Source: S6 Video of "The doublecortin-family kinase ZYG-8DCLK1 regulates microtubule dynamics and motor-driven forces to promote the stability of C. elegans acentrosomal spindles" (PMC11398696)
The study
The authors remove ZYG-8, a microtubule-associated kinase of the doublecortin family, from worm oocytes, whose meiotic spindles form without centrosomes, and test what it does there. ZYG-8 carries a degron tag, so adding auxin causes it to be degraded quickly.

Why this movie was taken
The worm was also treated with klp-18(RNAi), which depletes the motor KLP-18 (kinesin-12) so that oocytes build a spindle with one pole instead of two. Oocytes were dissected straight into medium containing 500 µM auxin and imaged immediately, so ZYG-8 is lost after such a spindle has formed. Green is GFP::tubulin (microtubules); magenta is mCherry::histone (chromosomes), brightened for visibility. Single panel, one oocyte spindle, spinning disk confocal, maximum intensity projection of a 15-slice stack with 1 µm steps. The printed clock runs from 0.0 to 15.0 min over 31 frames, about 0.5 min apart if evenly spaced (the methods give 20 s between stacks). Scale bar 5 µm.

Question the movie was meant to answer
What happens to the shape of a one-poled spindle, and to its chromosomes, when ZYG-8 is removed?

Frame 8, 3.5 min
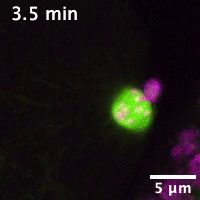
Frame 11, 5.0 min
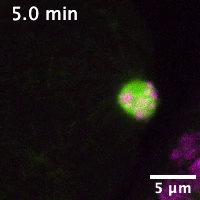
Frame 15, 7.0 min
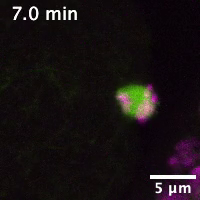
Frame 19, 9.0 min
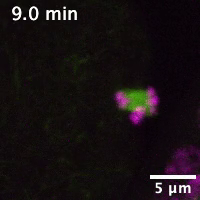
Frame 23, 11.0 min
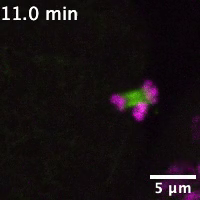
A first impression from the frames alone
A KLP-18-depleted array separates chromosomes into two opposed sets instead of drawing them to one pole. Seen: histone bodies sort into an interior and a cortical set by 3.5 min, and the distance between sets grows from about 2 to 3.6 µm by 11-12 min across a gap that stays filled with GFP::tubulin. Established: klp-18(RNAi) chromosomes normally move toward the single pole at anaphase. Inference: outward sliding, perhaps by kinesin-5 BMK-1, acts within a one-poled array once ZYG-8 is lost. Two focused poles are never visible, so the array could be two-sided without being truly bipolar.

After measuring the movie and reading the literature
One-poled spindle pulls chromosomes into two sets
In one worm egg whose spindle should have only one pole, removing the protein ZYG-8 is followed by the chromosomes splitting into two opposed groups with microtubules between them, a result the authors themselves report for this movie.

What cannot be tested comes first: only a projection is available, so the true 3D distance between the chromosome sets, the poles and any sliding are unmeasured in this oocyte.

A worm oocyte lacking KLP-18 builds a spindle with one pole, and at anaphase its chromosomes normally move in toward that pole. Here ZYG-8 is also being destroyed, and the first reader saw the chromosomes part into two sets.

The sorting is there in this one oocyte. The inner and cortical sets lie 2.5-2.6 µm apart at frames 7-10, and 2.99 to 3.62 µm apart from frame 17 to 24, with tubulin filling the gap at about ten times background or more while its area falls from 14.9 to 4.9 µm². The third, lower histone body is best read as the polar body, which crosses the spindle in projection at frames 10-17. Before frame 17 its boundary with the cortical set is unreliable.

Several measurements go against a clean growth. A sudden turn at frame 25-26 removes 0.66 µm, as much as the growth itself, and the distance stays at 2.86-3.11 µm afterwards. The two sets also carry unequal histone signal. So the extent of growth is unsafe; the two opposed sets are not.

Of two auxin movies opened, one segregates: S7 ends as a compact oval. One-poled movies without auxin (S5, S8) or without BMK-1 (S9) form no two sets, 0 of 3, though they are not stage-matched and S5 and S9 shrink unevenly. A normal anaphase (S3) looks like the main movie, with tubulin between two plates and no sharp poles, 2.81 to 4.21 µm. Missing focused poles are thus normal at this stage. "Two-sided but not bipolar" has no positive evidence here.

The paper already reports this: bidirectional segregation in 4/12 oocytes, with these frames in Fig 5C and pole counts in Fig 5B. Fig 6 and 5/5 films show that reorganisation needs BMK-1 in that cohort. The reader's main controls, poles, no auxin and no BMK-1, were therefore done on other oocytes. Earlier work found BMK-1-dependent bidirectional segregation in KLP-18-depleted oocytes lacking dynein, and bipolar anaphase from broken ZYG-8-depleted spindles.

What remains is small: whether bipolarity returned before anaphase or only during it. This movie cannot settle that. The observation is sound, the kinesin-5 cause is untested in this oocyte but supported by the paper's cohort, and novelty is low.

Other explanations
1. Tilt: a fixed separation turning into the image plane. For: the frame 25-26 drop equals the growth over clean frames, distance stays about 3 µm afterwards, and the polar body crosses the spindle. Against: net rise over frames 17-24 in several steps, and sorting visible by frames 8-10. Tubulin shrinkage is only weak evidence against, since microtubules are also lost. About 25% as sole cause of the growth, about 60% as a contributor; it does not explain the sorting itself.
2. Anaphase-specific reorganisation: the array became two-sided only at anaphase, bipolarity never restored beforehand. For: Li 2023 saw broken ZYG-8-depleted metaphase spindles form bipolar anaphase B spindles; anaphase sorting after KLP-15/16 loss; here a compact ball, not two clear poles, precedes separation. Against: plain klp-18(RNAi) oocytes do not segregate into distinct groups. About 35%, overlapping the main explanation.
3. The polar body counted as a chromosome set. Against: traceable as the third lower body and two sets remain without it. For: the boundary is unreliable before frame 17. About 7%.
4. Incomplete KLP-18 knock-down. For: penetrance 4/12. Against: no-auxin cohort almost all one-poled (Fig 5B, read by eye). About 5%.

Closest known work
Nearest: PMC11398696 (opened, source): same movie, same conclusion, BMK-1 tested. Nothing about the main finding is left as new.
PMC8963883 Cavin-Meza 2022 (opened): in klp-18(RNAi) oocytes with dynein removed, individual chromosomes form mini bipolar spindles and segregate bidirectionally, dependent on BMK-1. Same motor and logic; differs in protein removed and in mini spindles rather than one array.
PMC10775986 Li 2023 (opened): ZYG-8 loss slows anaphase B, causes a pause between anaphase A and B, and broken metaphase spindles still make bipolar anaphase B spindles; KLP-18 present there.
PMC5614648 (opened): after KLP-15/16 loss microtubules reorganise in anaphase and segregate; klp-18 loss alone gives no distinct groups.
PMC8225387 (opened): microtubule density shifts from poles to midzone in normal anaphase.
PMC10690225 (seen in search only): preprint of the source.

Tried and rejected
Automatic splitting of sets at frames 11-13 (polar body overlap). Rate from frames 14-24 (0.17 µm/min), replaced by frames 17-24 because the polar-body boundary is unreliable before 17. Frames 26-31 left out of the rate because of the abrupt turn, though their lower distances are reported. Fraction of histone inside tubulin in the main movie (includes the polar body). The search for Danlasky 2020 did not return the paper itself.

